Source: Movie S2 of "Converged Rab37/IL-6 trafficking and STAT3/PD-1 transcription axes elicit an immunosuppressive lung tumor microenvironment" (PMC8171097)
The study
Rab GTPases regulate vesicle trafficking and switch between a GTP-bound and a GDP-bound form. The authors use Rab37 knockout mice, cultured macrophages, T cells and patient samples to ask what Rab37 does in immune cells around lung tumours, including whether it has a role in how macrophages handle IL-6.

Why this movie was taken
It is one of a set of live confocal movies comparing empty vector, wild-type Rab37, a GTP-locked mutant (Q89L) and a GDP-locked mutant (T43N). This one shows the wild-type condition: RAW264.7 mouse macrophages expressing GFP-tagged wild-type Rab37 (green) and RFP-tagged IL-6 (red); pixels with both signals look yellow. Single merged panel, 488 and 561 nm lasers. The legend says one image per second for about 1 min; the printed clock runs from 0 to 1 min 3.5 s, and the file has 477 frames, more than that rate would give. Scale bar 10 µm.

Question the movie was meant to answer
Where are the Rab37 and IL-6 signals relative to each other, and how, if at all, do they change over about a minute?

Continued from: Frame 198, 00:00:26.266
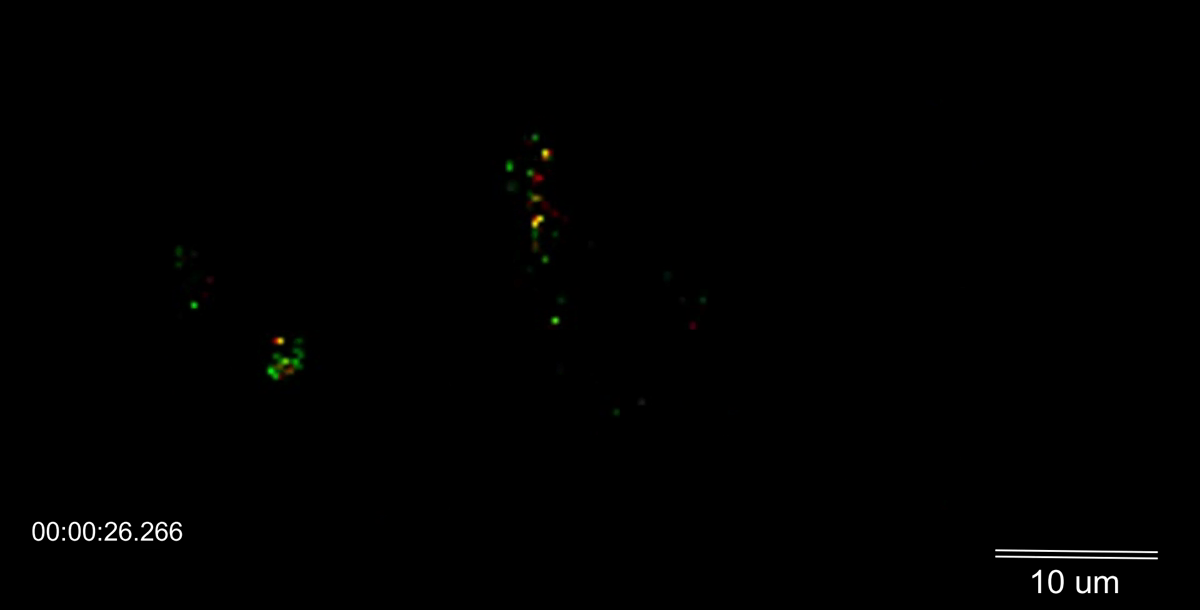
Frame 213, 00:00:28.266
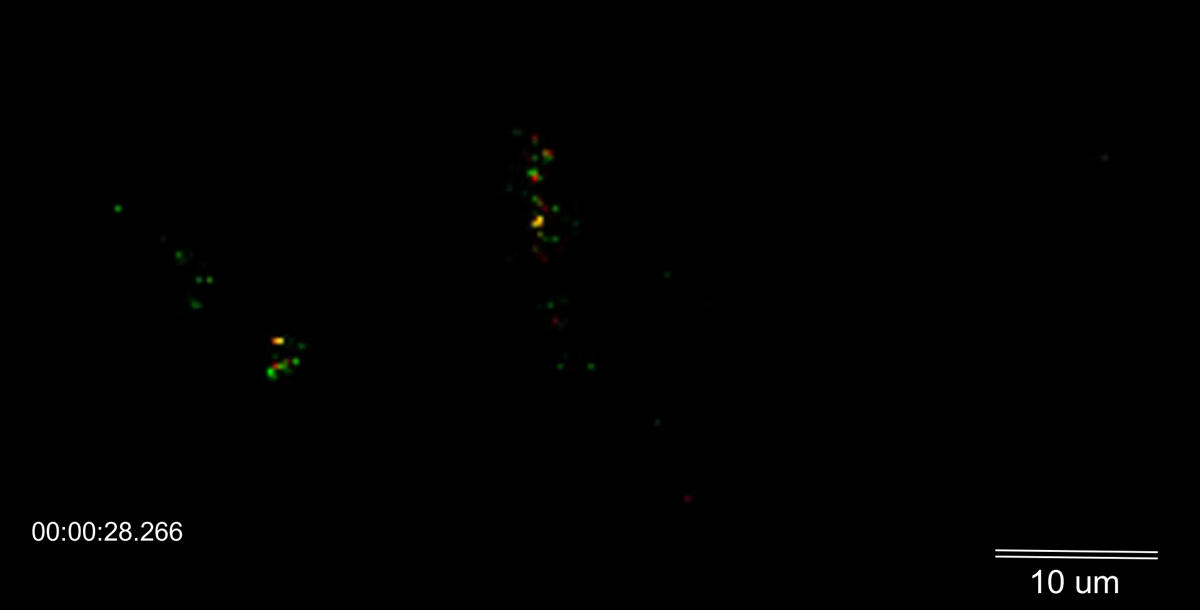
The macrophages keep their anchored Rab37/IL-6 compartments, and the patch in the brighter cluster partly regathers. Its scattered Rab37 puncta thin out, while IL-6 is again a compact spot between the remaining ones, so my suggestion that an endosome was breaking up now looks less likely than vesicles shifting locally or in depth. The isolated spot beside it keeps its place, with some Rab37 now on its IL-6 side.

At the arc's IL-6-rich end, the two sites about 1.5 µm apart change in opposite ways again: the strongly double-positive one dims in both proteins and tips toward IL-6, and the other regains adjacent Rab37. A third, about 2.7 µm farther along, stays double-positive, so association lasts longer at some sites.

In the arc's trailing part, the bright Rab37 punctum loses over 90% of its Rab37 at a fixed position, while its IL-6 falls by less than half and is left behind. Uneven loss like this fits Rab37 leaving an IL-6 site, or one of two touching vesicles departing, better than focal drift alone. In the dimmer cluster, Rab37 appears where dim IL-6 lay. Neither change shows release. A lone IL-6 punctum appears over 10 µm from the one that vanished, too far for ordinary motor transport in 2 s.

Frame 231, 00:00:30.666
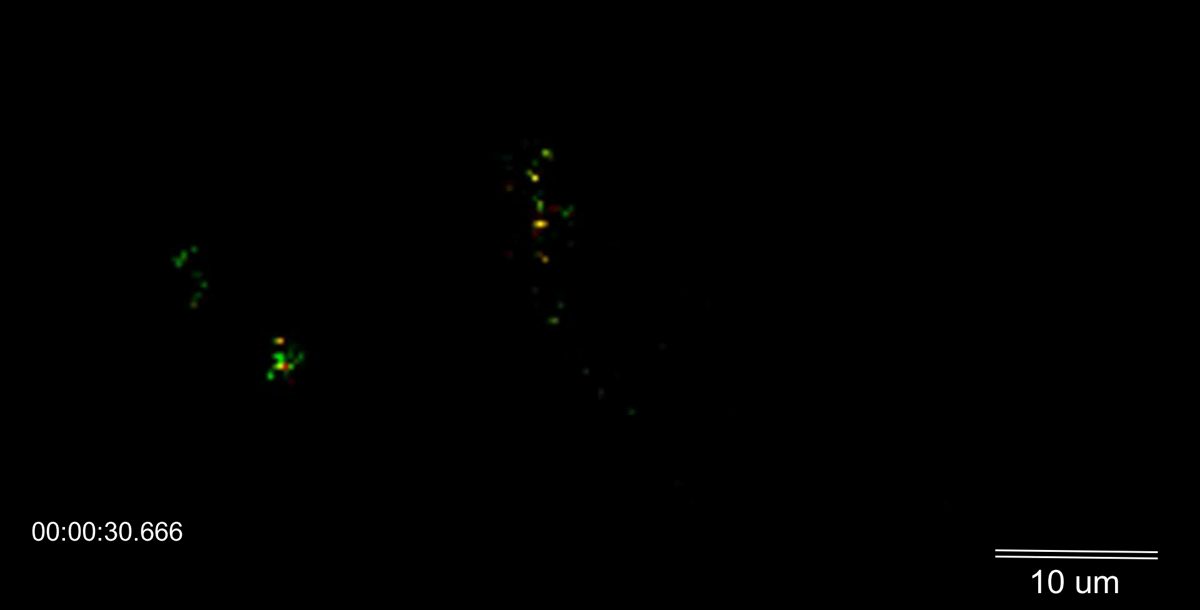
The macrophages bring Rab37 and IL-6 into closer register at several anchored sites. At the arc's IL-6-rich end, a site split between the proteins becomes compactly double-positive, an IL-6-dominated one gains Rab37, and the persistent double-positive site stays in place. In the trailing part, the site that had been left with faint IL-6 keeps that IL-6 unchanged while Rab37 returns several-fold at the same position. Rab37 recruitment to a standing IL-6 compartment, or docking of a Rab37 vesicle, would fit, but this resembles earlier gains that reversed.

In the brighter cluster, Rab37 gathers around the patch and a double-positive core returns. The IL-6-rich edge switches to the same opposite side in both the patch and the isolated spot, a shift of roughly 0.3 µm. Drift between channel captures is unlikely, because Rab37 and IL-6 in the arc line up in this image without any offset. Adjoining domains or vesicles changing places is the better reading, at the limit of this image's detail.

The dimmer cluster's Rab37 puncta rearrange, one with faint IL-6. Its Rab37 outlier and the lone distant IL-6 punctum vanish without visible paths, so release cannot be inferred.

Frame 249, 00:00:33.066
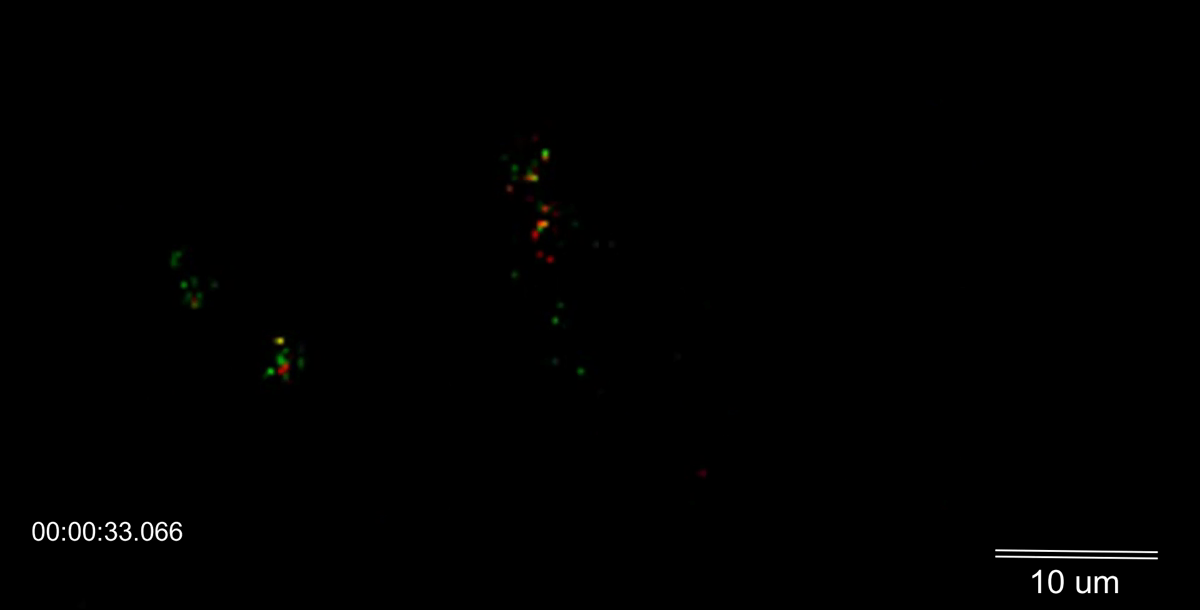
The macrophages lose some of the Rab37/IL-6 overlap gained in the last note, while the compartments stay anchored. In the brighter cluster, the patch loses nearly half of its Rab37 while its IL-6 hardly changes, so the double-positive core gives way to a compact IL-6 spot beside dimmer Rab37 puncta. In the arc, the compact double-positive site becomes mainly IL-6, and another about 2 µm away resolves into IL-6 puncta without clear Rab37.

Rab37 leaving membranes could contribute, especially in the patch, but the additional IL-6 puncta suggest that vesicles also arrived, separated or entered focus. The isolated spot instead becomes more evenly mixed and a Rab37-dominated site at the arc's tip brightens, so uniform Rab37 bleaching is unlikely. IL-6 lies on different sides of Rab37 at different sites, which also argues against a common channel offset.

In the dimmer cluster, Rab37 puncta now flank a faint IL-6 spot. A far-arm punctum keeps its position and Rab37 but loses part of its faint IL-6. A lone IL-6 punctum appears well beyond the arc without a visible path, so it is not evidence of export.

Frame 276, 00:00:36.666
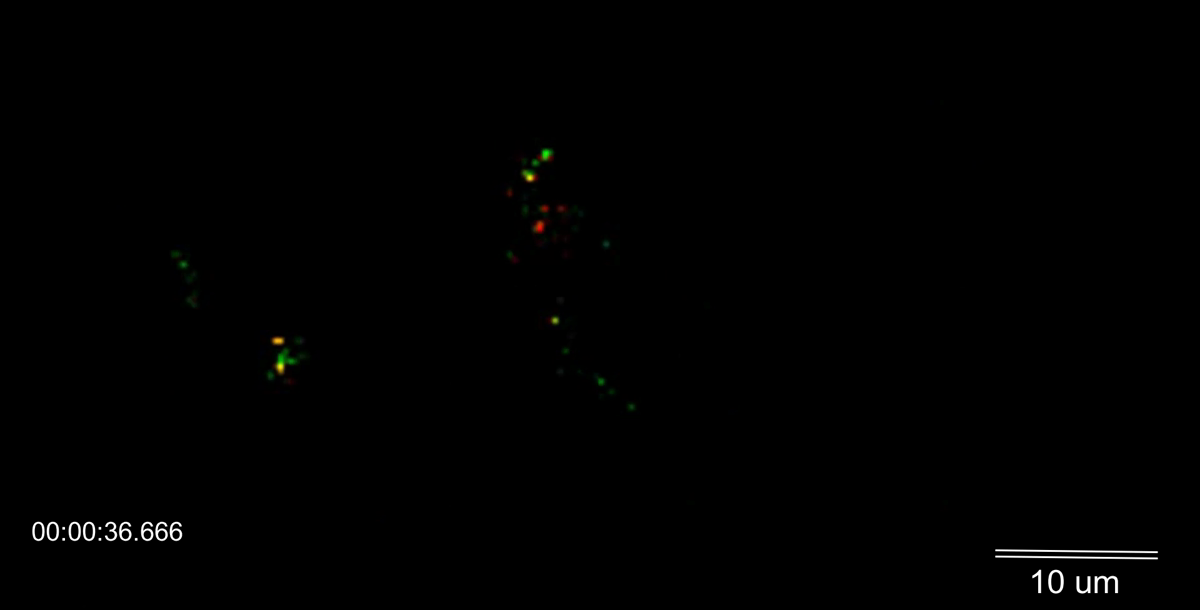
The macrophages again shift Rab37/IL-6 overlap in opposite directions at neighbouring anchored sites. In the brighter cluster, the patch's IL-6 spot becomes strongly double-positive beneath a branched group of Rab37 puncta, while the isolated spot about 1.6 µm away stays put but shifts toward IL-6. At the arc's IL-6-rich end, the tip site and its double-positive neighbour gain Rab37, whereas the main IL-6 site about 3 µm from that neighbour loses most of its Rab37 and two nearby IL-6 puncta disappear. Local Rab37 exchange or vesicle docking fits these differences better than a cell-wide change.

The far-arm punctum that had dimmed in IL-6 holds its place and is now double-positive, so IL-6 may be repeatedly associating with one Rab37 site, or flickering around detection.

Beyond it, several Rab37 puncta lie in a line along the arm. Two of them, nearly 2 µm apart, were present together for two images before the nearer one vanished, so the line is at least partly separate vesicles rather than one moving along a track; a short run cannot be excluded, but no path is visible. The lone distant IL-6 punctum and several dimmer-cluster puncta are also lost, without evidence of release.

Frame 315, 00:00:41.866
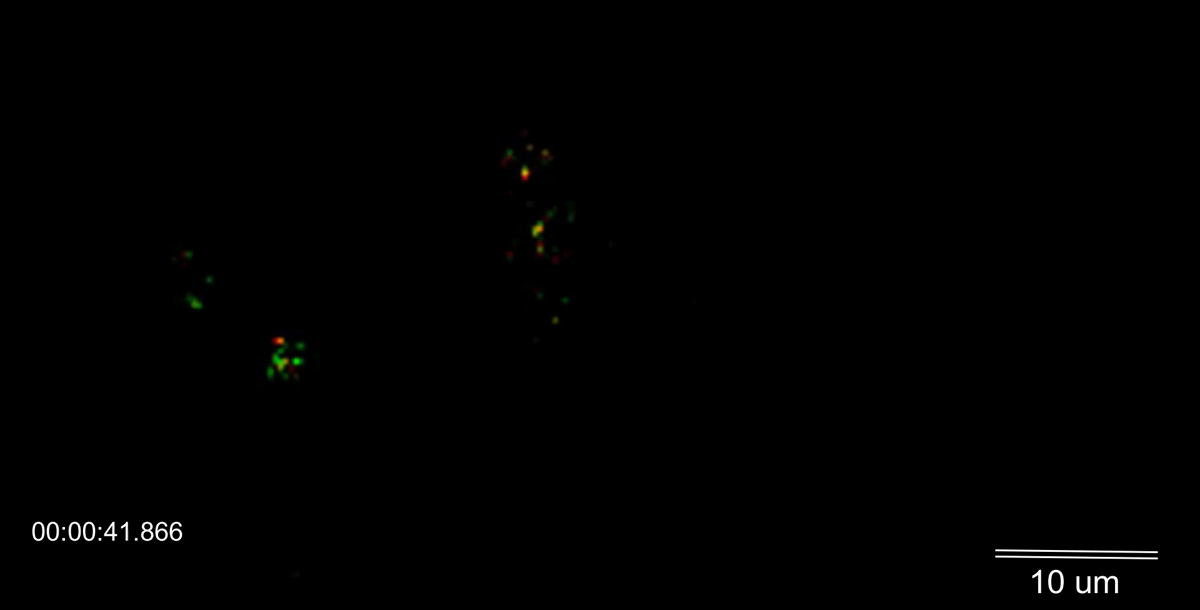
The macrophages again redistribute Rab37 among anchored IL-6 compartments. At the arc's IL-6-rich end, the main IL-6 site keeps its place but becomes strongly double-positive, and a smaller mixed structure appears about 1.2 µm away. The tip site loses most of its Rab37 and retains a dim mixed signal, while its double-positive neighbour persists. Rab37 recruitment, or docking of Rab37 vesicles, could explain the gain, but this site has reversed before.

In the brighter cluster, the patch's double-positive core weakens as Rab37 puncta spread around it with small IL-6 spots between them. The isolated spot stays put and keeps its IL-6 brightness while its Rab37 falls by about 40%. Loss of one protein from a standing compartment fits Rab37 leaving, or a Rab37 vesicle departing, better than the whole spot sinking from focus.

The far-arm punctum keeps its position throughout but is IL-6-rich at 37-38 s, evenly mixed at 40 s and dim in both proteins by the end. The two proteins thus vary partly independently at one site, and the final dimming of both may be focal. The Rab37 line beyond it has vanished as a group, which also points to focal change. No release is visible.

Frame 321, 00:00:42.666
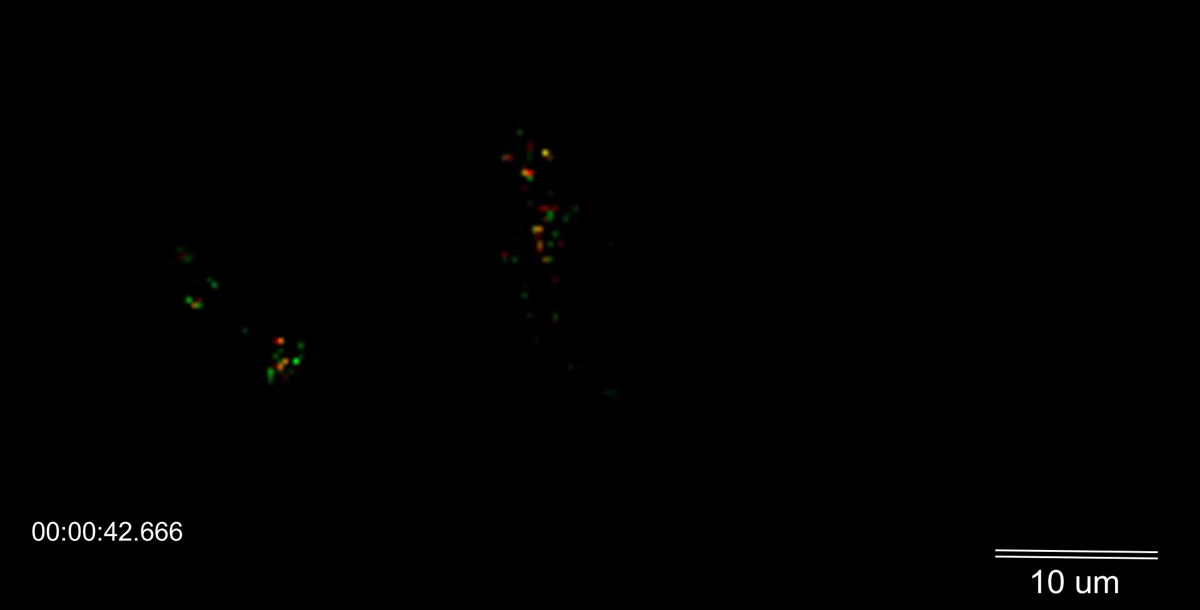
The macrophages strip Rab37 from some anchored IL-6 compartments while strengthening Rab37/IL-6 overlap at another. At the arc's IL-6-rich end, the main site loses much of the Rab37 it had just gained and shifts back toward IL-6, as does the smaller mixed structure beside it, repeating the earlier reversals. The tip site instead brightens into a compact double-positive spot, and its neighbour, about 1.5 µm away, splits into IL-6, mixed and Rab37 parts.

In the brighter cluster, Rab37 puncta around the patch thin out, leaving two IL-6-rich mixed spots, yet a bright Rab37 punctum less than 1 µm away persists. Local Rab37 dissociation or departure of small vesicles fits better than uniform fading. The isolated spot stays put.

IL-6 puncta also appear beside Rab37 between the arc's main sites, and the dimmer cluster gains IL-6 next to Rab37. Arrival or focal change could explain both, since everything switches in one image update without visible paths or release.

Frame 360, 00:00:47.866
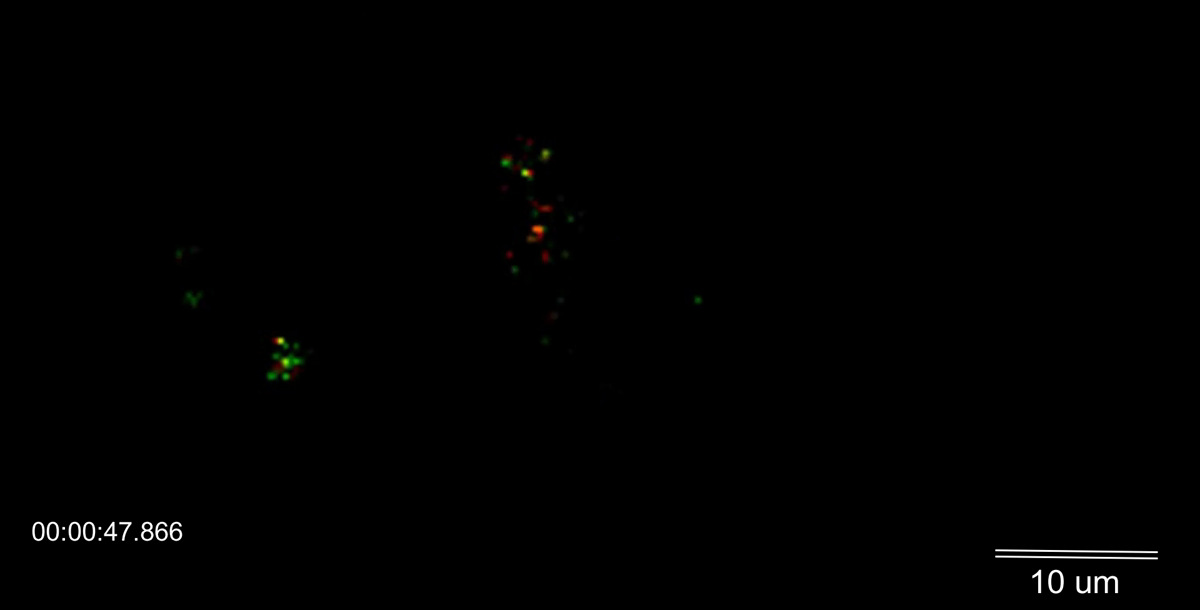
The macrophages gather Rab37 onto the anchored compartments of the brighter cluster over these 5.2 s, while much of the arc shifts toward IL-6 after a brief swing the other way. The isolated spot changes from IL-6-rich to strongly double-positive without moving, its Rab37 more than doubling step by step. About 1.4 µm away, the patch's two IL-6-rich spots give way to one Rab37-rich mixed core, ringed by Rab37 puncta with dim IL-6 between them. Rab37 recruitment or docking of Rab37 vesicles would fit, but the patch's IL-6 spots also go, so vesicles may have traded places.

In the arc, the main site first regains Rab37 and is strongly double-positive at 43-46 s, then loses nearly half of it while its IL-6 keeps rising, and nearby sites lose their Rab37. About 3.5 µm away, the split neighbour of the tip site is compactly double-positive again. Its IL-6 edge lies opposite to the isolated spot's, which argues against a uniform channel offset.

The dimmer cluster loses visible IL-6 while its Rab37 dims, so focal drift is possible. A Rab37 punctum brightens well beyond the arc where faint signal already lay, so it need not have travelled there. No release is visible.

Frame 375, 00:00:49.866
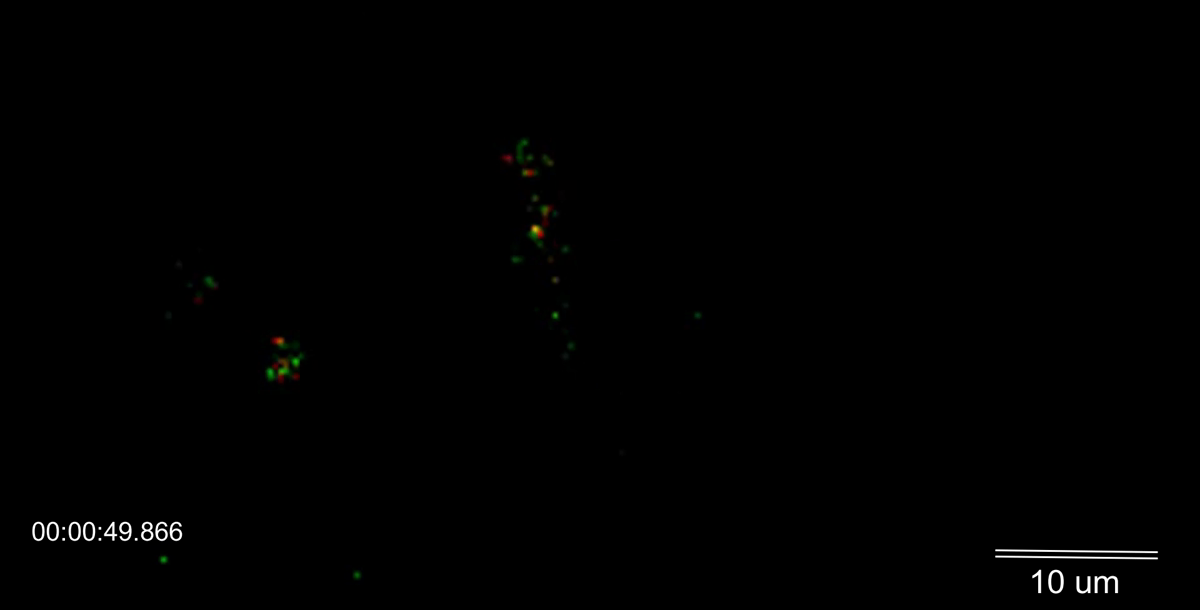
The macrophages reverse the last note's balance: the brighter cluster's anchored compartments lose Rab37 while the arc's main site regains it. The isolated spot stays put but shifts from strongly double-positive to IL-6-rich, and the patch's Rab37-rich core gives way to a dim mixed area among Rab37 and IL-6 puncta. About 3.5 µm from the arc's main site, the tip's neighbour also shifts toward IL-6. Rab37 dissociation could contribute, but the rearranged puncta suggest vesicles moved too. This again looks like reversible local exchange, not lasting loading.

At the arc's tip, IL-6 replaces a Rab37 punctum, which losing Rab37 alone cannot explain. Rab37 puncta return in the far arm, and IL-6 returns beside Rab37 in the dimmer cluster, consistent with the focal drift suggested there.

Beyond the arc, a dimmer Rab37 punctum lies 0.9 µm from the previous one, possibly a short movement. Two Rab37-only puncta appear over 13 µm from the brighter cluster, too far for ordinary motor transport from it in 2 s; they probably entered focus or are noise. No release is visible.

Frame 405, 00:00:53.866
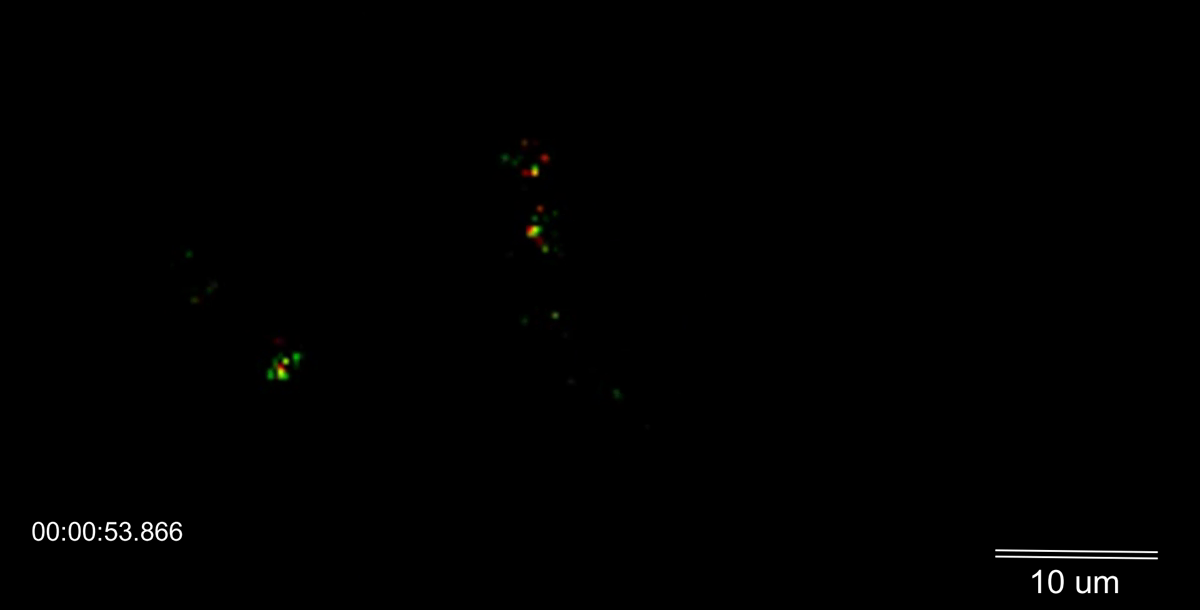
The macrophages lose most of the Rab37/IL-6 signal from their longest-lived anchored spot, the isolated one in the brighter cluster, which keeps its place but retains only dim IL-6. Both proteins there first brighten again at about 50 s, weaken at 51.6 s and drop together in the image at 52.8 s. About 1.4 µm away, the patch instead regathers into two double-positive spots with IL-6 between them, so bleaching or focal drift across the cluster is unlikely. The isolated vesicle could have moved in depth, shed membrane toward the patch, or fused with the plasma membrane. With no path or spreading IL-6 visible, release remains a guess.

In the arc, the main site and the tip's neighbour both gain overlap, and IL-6 changes sides in a broadly similar direction at each, so a small offset between channels could contribute. At the tip, Rab37 replaces IL-6, while about 2.4 µm away IL-6 replaces dim Rab37, again fitting local vesicle turnover.

The far-arm site stays put but swaps its balance: Rab37 falls and IL-6 dominates at 50-52 s, then Rab37 partly returns beside the IL-6, as most other puncta there vanish. The two distant Rab37-only puncta are gone, as expected for noise or brief passage through focus.

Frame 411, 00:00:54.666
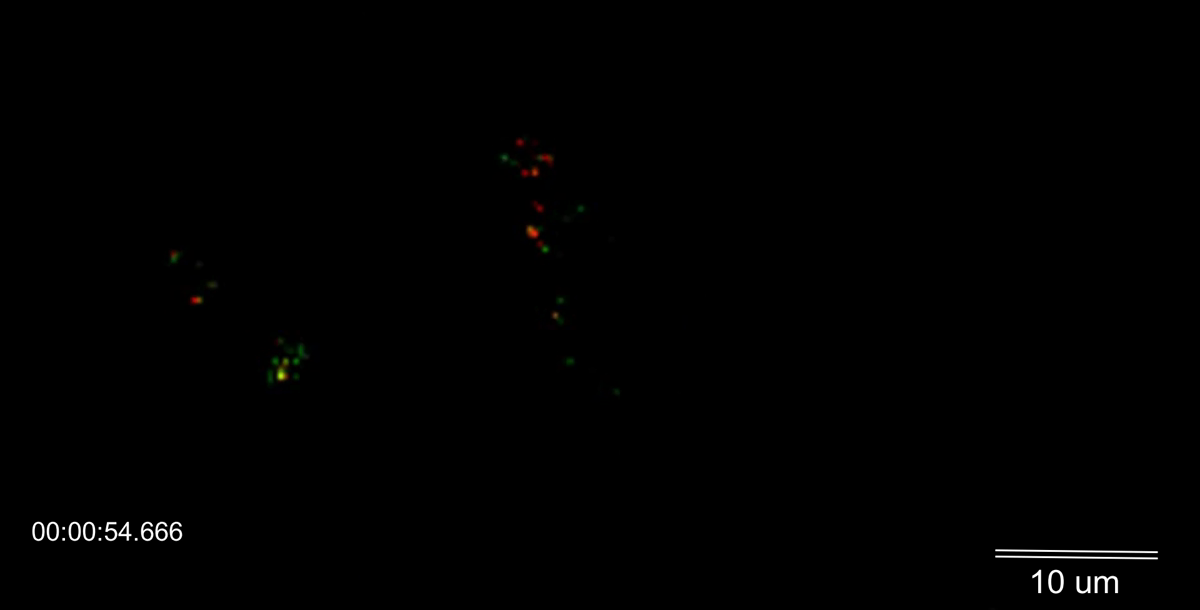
The macrophages lose Rab37 from the arc's two main anchored compartments, so the overlap gained in the last note reverses within one image update. The main site and the tip's neighbour both hold position and keep IL-6 while turning IL-6-rich. Rab37 dissociation or departure of small Rab37 vesicles would fit. Rab37 also dims through much of the brighter cluster, so a brief drop in Rab37 detection may contribute, although new Rab37 puncta beside the arc and in its far arm argue against a uniform one.

The brighter cluster's patch keeps one compact double-positive spot while its second weakens. The isolated spot regains faint Rab37 with its dim IL-6 at the same place, so movement in depth now seems likelier than the fusion I suggested.

The dimmer cluster gains IL-6: one faint mixed spot becomes IL-6-rich in place, and a Rab37/IL-6 pair appears about 0.9 µm from a lost Rab37 punctum. That could be a short movement or a focal change; no path or release is visible.

